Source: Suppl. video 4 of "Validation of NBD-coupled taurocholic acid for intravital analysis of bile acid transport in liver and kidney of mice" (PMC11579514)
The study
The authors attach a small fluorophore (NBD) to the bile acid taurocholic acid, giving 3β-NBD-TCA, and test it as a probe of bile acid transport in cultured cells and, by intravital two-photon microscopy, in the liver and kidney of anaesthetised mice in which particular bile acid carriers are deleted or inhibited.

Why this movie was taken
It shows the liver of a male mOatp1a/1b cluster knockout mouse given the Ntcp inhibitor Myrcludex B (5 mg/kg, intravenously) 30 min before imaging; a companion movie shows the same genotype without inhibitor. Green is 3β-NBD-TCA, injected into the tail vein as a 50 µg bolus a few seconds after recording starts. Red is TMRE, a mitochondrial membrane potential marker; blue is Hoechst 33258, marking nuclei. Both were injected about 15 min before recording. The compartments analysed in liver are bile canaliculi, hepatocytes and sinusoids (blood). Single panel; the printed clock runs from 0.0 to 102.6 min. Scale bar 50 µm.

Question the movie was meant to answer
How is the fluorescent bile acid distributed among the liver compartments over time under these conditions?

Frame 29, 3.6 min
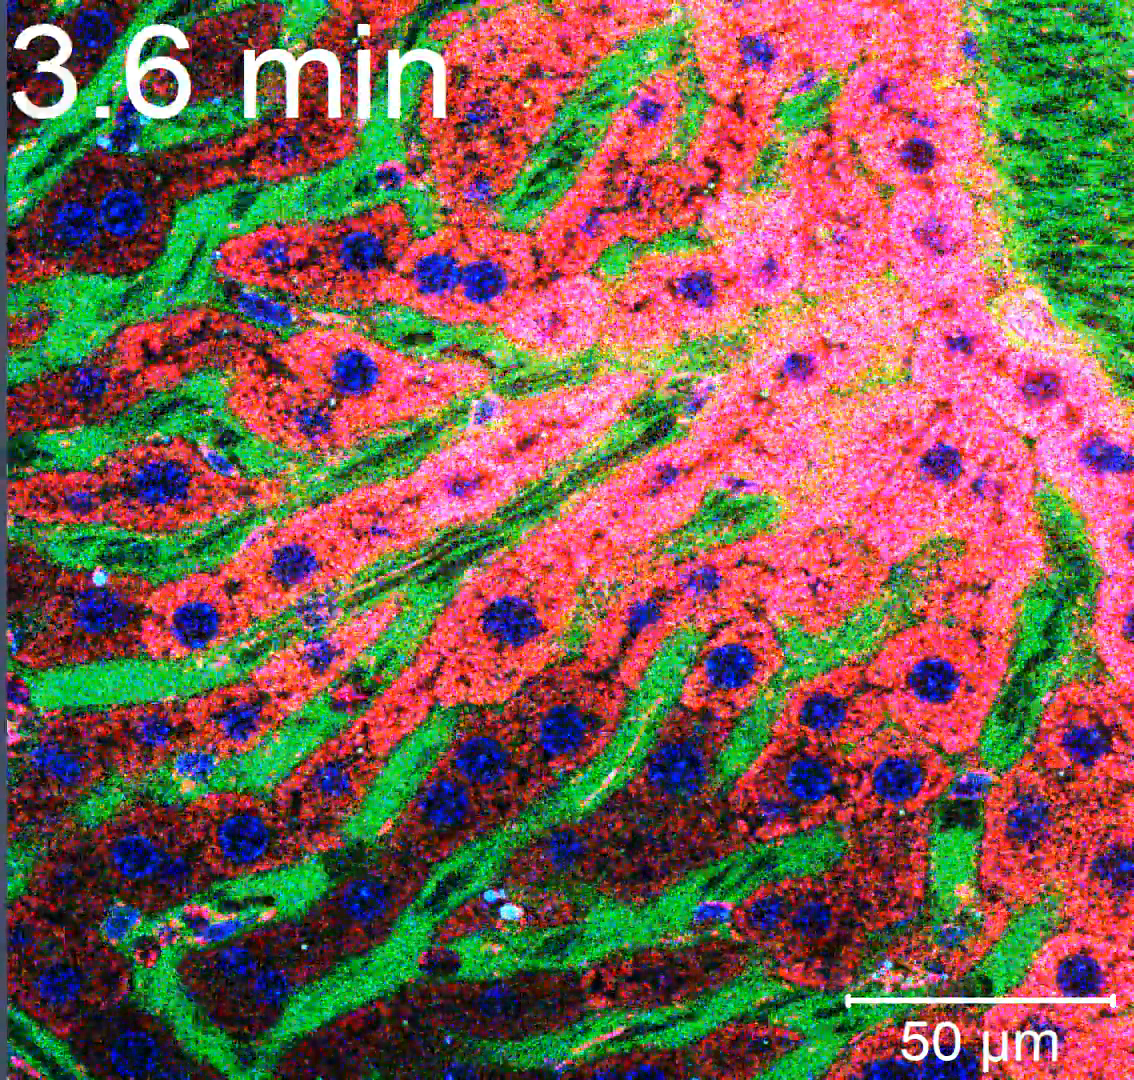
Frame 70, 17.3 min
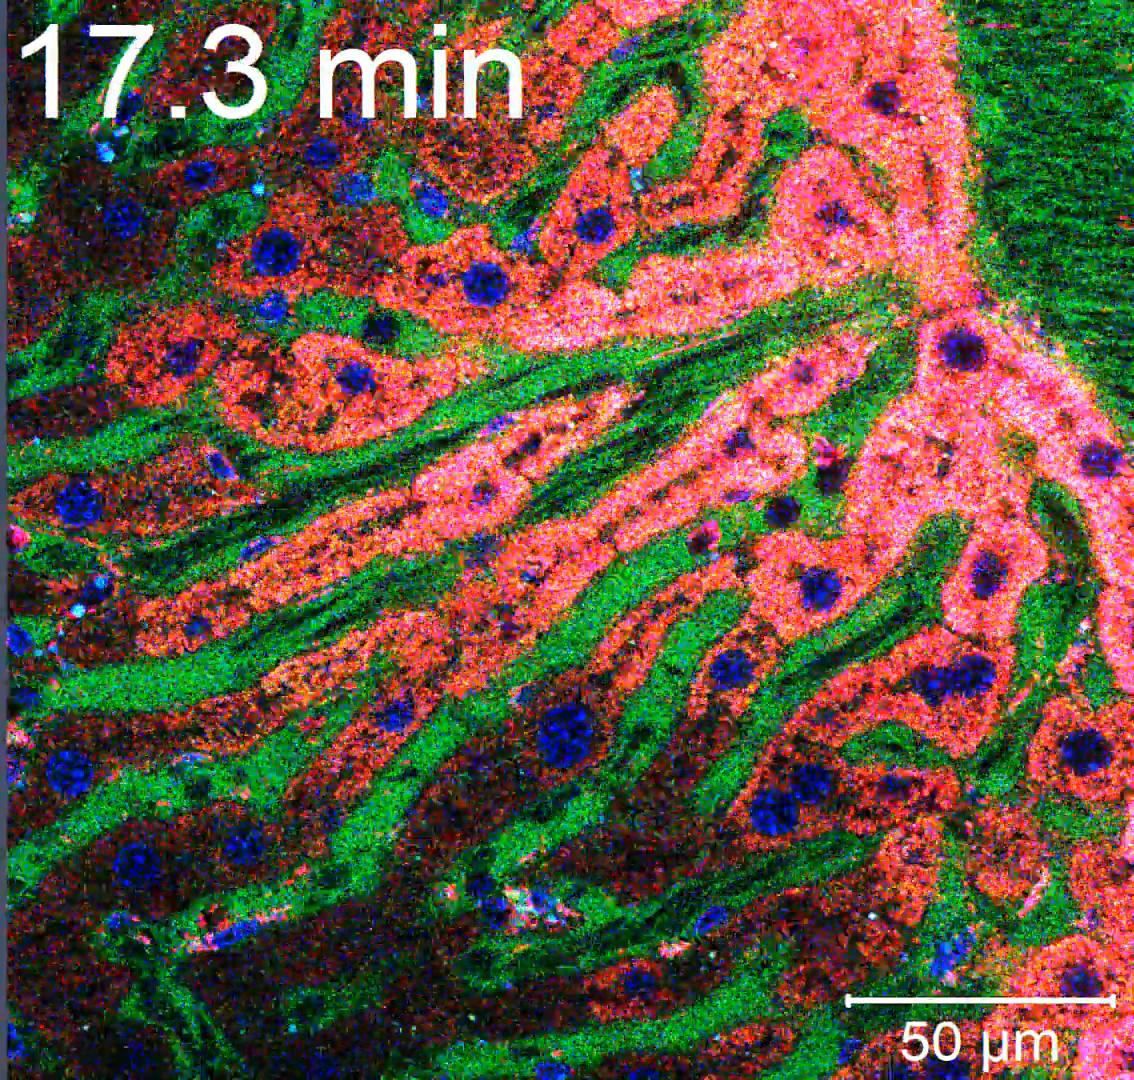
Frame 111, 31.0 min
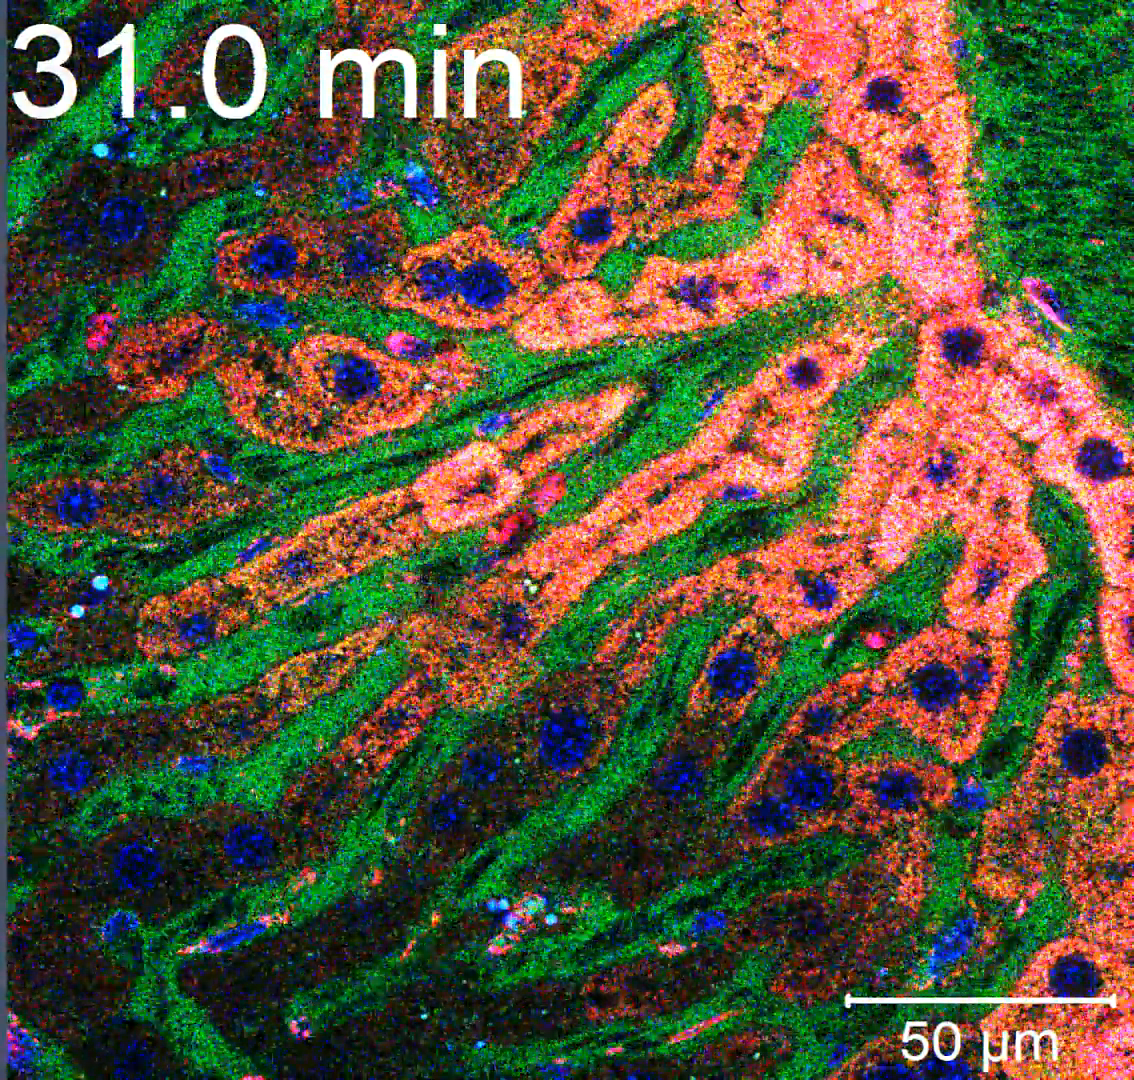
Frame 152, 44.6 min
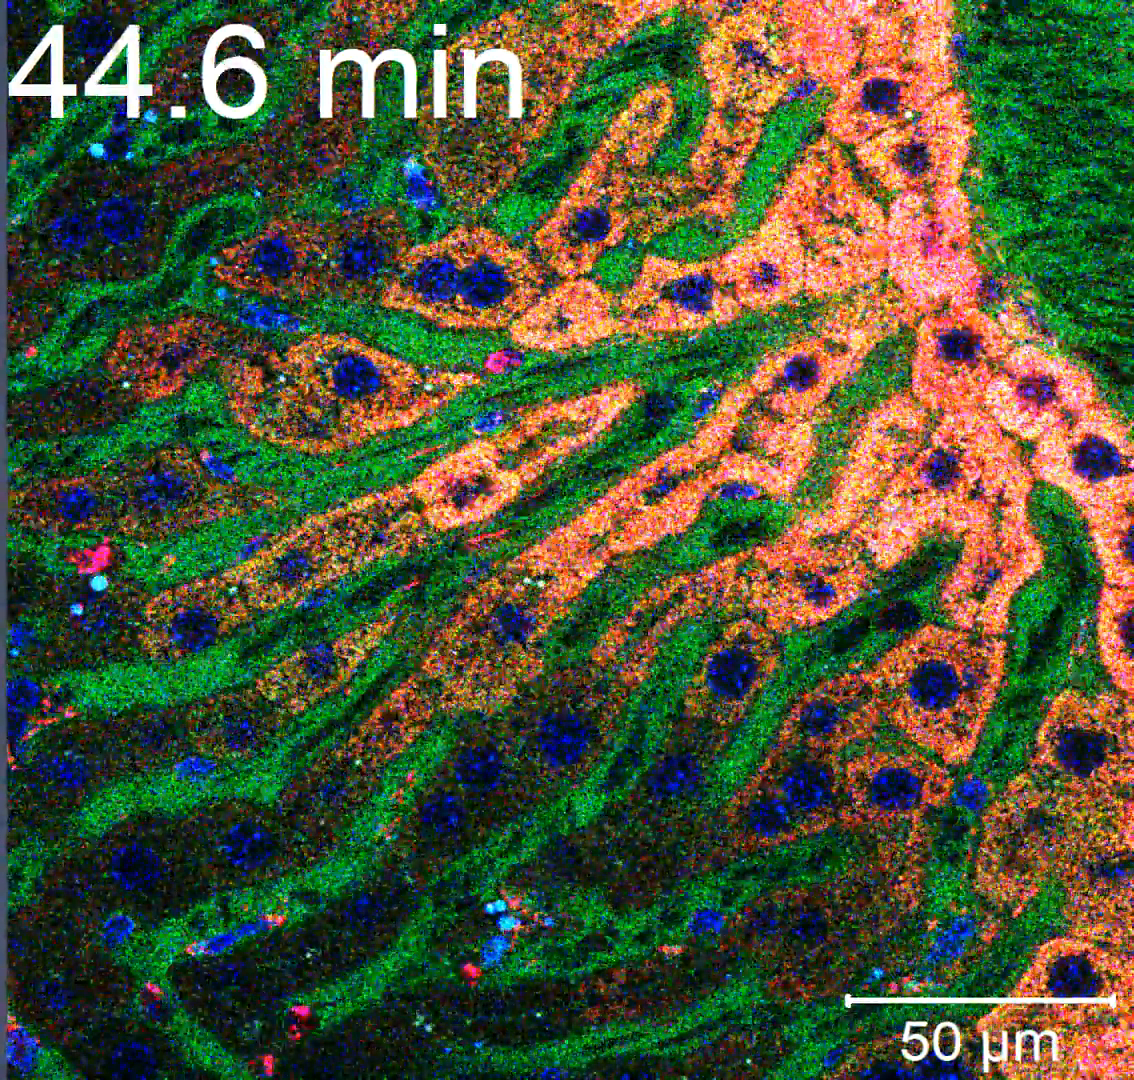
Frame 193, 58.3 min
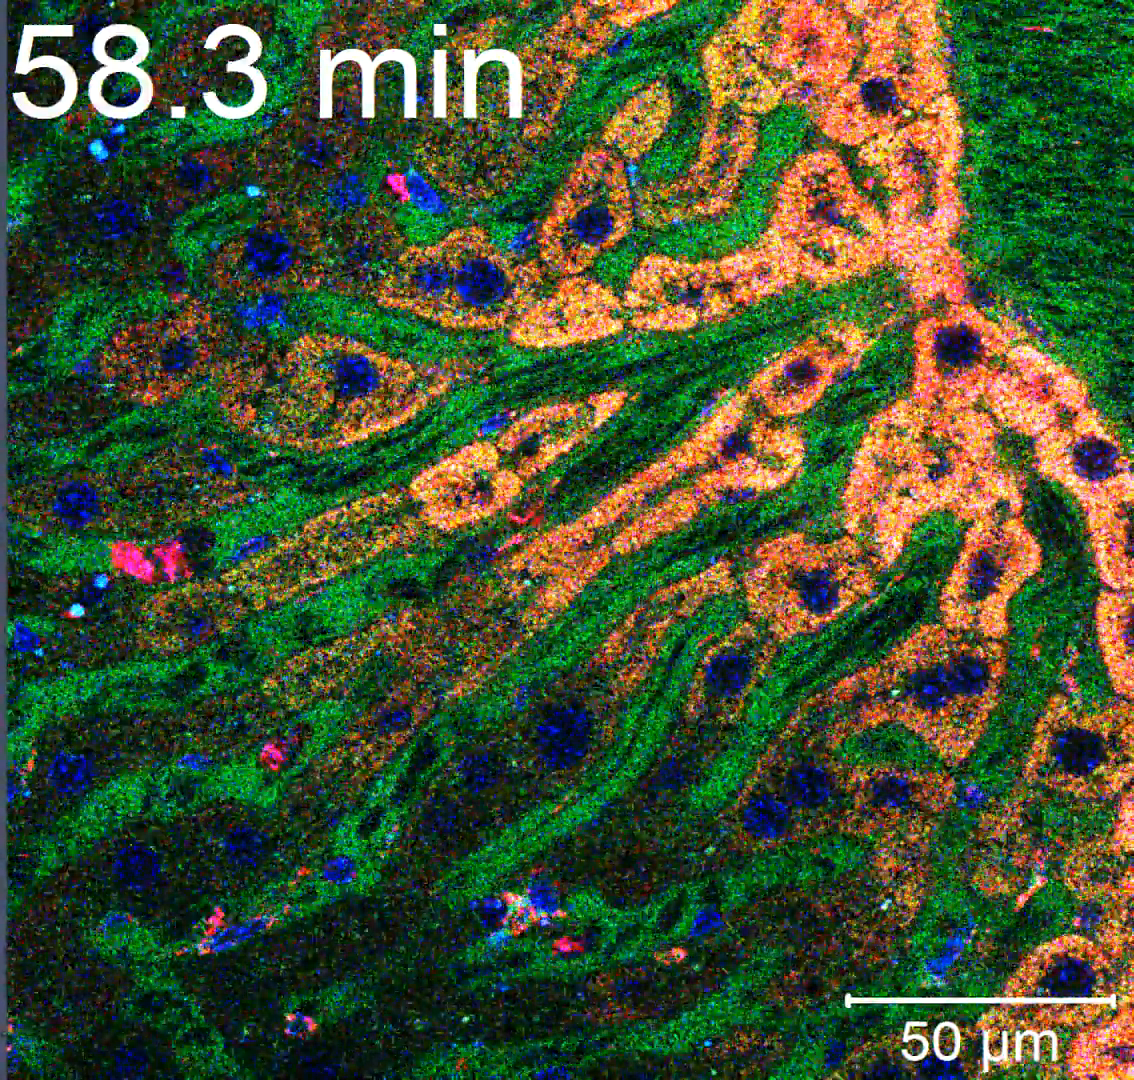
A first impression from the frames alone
The slow hepatocyte 'uptake' may be partly a TMRE photoproduct in the probe channel rather than bile acid. Seen: the probe-channel gain is strongest where TMRE is richest. It is granular, spares nuclei, builds while TMRE falls, then plateaus, and never leads to bright canaliculi. TMRE-poor cells beside equally labelled plasma gain little. TMRE-positive cells newly arriving in sinusoids stay almost purely TMRE-like late in the movie, while repeatedly scanned hepatocytes become mixed. Established: rhodamines can lose N-alkyl groups under light and give blue-shifted products. Inference: a blue-shifted product made in mitochondria would explain every one of these features. Falling TMRE excludes simple spill-over but not conversion. Slow entry through residual carriers or diffusion remains possible, so the conclusion that residual uptake exists is less secure than the notes state.

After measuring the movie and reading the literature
Slow green rise: cause not settled
In one mouse with both main bile acid uptake routes blocked, liver cells slowly turn greener; colour spill-over from the red dye shapes the curve, and comparison with other movies favours slow probe entry, but an altered red dye cannot be ruled out as part of it.

The decisive controls (TMRE without probe, probe without TMRE, spectra, an unscanned field) are absent, so cause remains inferred and rests on one mouse.

What is seen. With both main bile acid uptake routes blocked, hepatocytes slowly gain green. After registration and spill correction, 122 of 131 cell-sized blocks rise between 45 and 100 min, more where more TMRE is lost. But TMRE-rich cells are already greenest before the probe in all six movies, and as TMRE fades this spill fades, producing much of the apparent plateau; corrected green continues upward. TMRE-poor cells gain too, about equally relative to their starting brightness.

What favours probe entry. Of four livers on the same scan schedule, only the one with persistently labelled blood rises late. The other three fall (rising blocks 73/157, 47/100, 22/174), although clearance of real probe could hide a product. In the ASBT-inhibited kidney, corrected green does not depend detectably on TMRE lost, but only 49 blocks could be used and the loss was small. In the seconds before the probe, four of six movies exclude the yield required here; this movie does not decide. Wild-type liver keeps 0.17 green per red level lost against 0.33 here, so, if yields carry over, an altered dye explains at most about half.

What favours the first reader. The late rise in this movie follows TMRE loss (slope 0.24, CI 0.02-0.40), its time course fits cumulative TMRE better than plasma exposure, bright canaliculi are not evident, and wild type with inhibitor keeps as much green per red level lost. Against it, there is no such dependence up to 28 min. An earlier, cleaner-looking kidney result of mine was unregistered and is withdrawn.

The paper plots the rise in Fig. 6B from mean raw green, while its text ranges from 'almost completely blocked' with rapid secretion to 'completely blocked'. Blue-shifting of tetramethylrhodamine is established and photoblueing is a recognised imaging artefact.

Verdict: the rise is ordinary and already plotted. Spill clearly shapes it. Slow probe entry is the likelier main cause (about 60%), a partial dye artefact is plausible (about 30%), and the first reader's claim that conversion explains every feature is not established.

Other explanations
1. TMRE photoproduct as the larger part: ~12%. For: late block slope 0.24, kinetic fit, similar gain per red level lost in three TMRE tertiles (0.29-0.32). Against: no dependence on TMRE lost up to 28 min here, the kidney slope, the pre-probe windows, the WT ceiling.
2. Photoproduct as a real minority share: ~30%, overlapping with the best reading; ceiling about half from WT if transferable.
3. Flavin/NAD(P)H change or green dequenching as TMRE leaves: ~15%. Would also give a TMRE-linked late rise; not separable without spectra or lifetime.
4. Simple spill alone: excluded as cause of the rise, because green rises as red falls; explains much of the pre-injection pattern.
5. Plasma haze: the early step, about 7% of the plasma step in core pixels; falls later.
6. Motion or focus: real and large enough to invalidate unregistered pixel tests, but the late rise remains after registration.

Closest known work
Nearest: PMC8154212 (opened): tetramethylrhodamine in solution under 560 nm light is demethylated with blue-shifted absorption. Same dye family; not TMRE, tissue or two-photon.
PMC11543600 (opened): photoblueing during confocal/STED scanning biases quantitative imaging. Same artefact class; far-red dyes.
PMC11579514 (source, opened): same rise, read as probe.
PMC4657468 (opened): Ntcp-knockout hepatocytes keep sodium-independent taurocholate uptake; does not test loss of both routes.
PMC8233734 (abstract only): OATP2B1, a candidate residual carrier.
Left as new: only the unproven suggestion that TMRE conversion adds to an NBD bile acid signal in liver. Four artefact-directed searches did not return such a report.

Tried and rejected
Unregistered kidney bins (equal gains of 26-27 for 35, 66, 95 red levels lost) were my strongest earlier evidence; kidney frames correlated only 0.31 before registration, so they are withdrawn and replaced by the weaker registered test.
Unregistered pixel regressions: slopes negative or near zero almost everywhere, with negative TMRE 'loss' in places; motion artefact, not used.
Registered slopes in controls, haze-adjusted: pre to 28 min WT -0.55, WT+Myrcludex -0.98, OatpKO -0.34; 45-100 min -0.17, -0.46, 0.03. OatpKO late slope before adjustment was 0.24 (CI -0.02 to 0.50), so a positive late slope may not be unique to this movie. Real probe washout confounds all of these.
Green-on-red slope across cells rises late in all 4 livers (0.47-0.68), confounded by haze and brightness.
OatpKO kidney: unsaturated red only 166->152, weak control.
Moving TMRE-bright cells as a spill standard: contaminated.
Canaliculi judged by eye only.

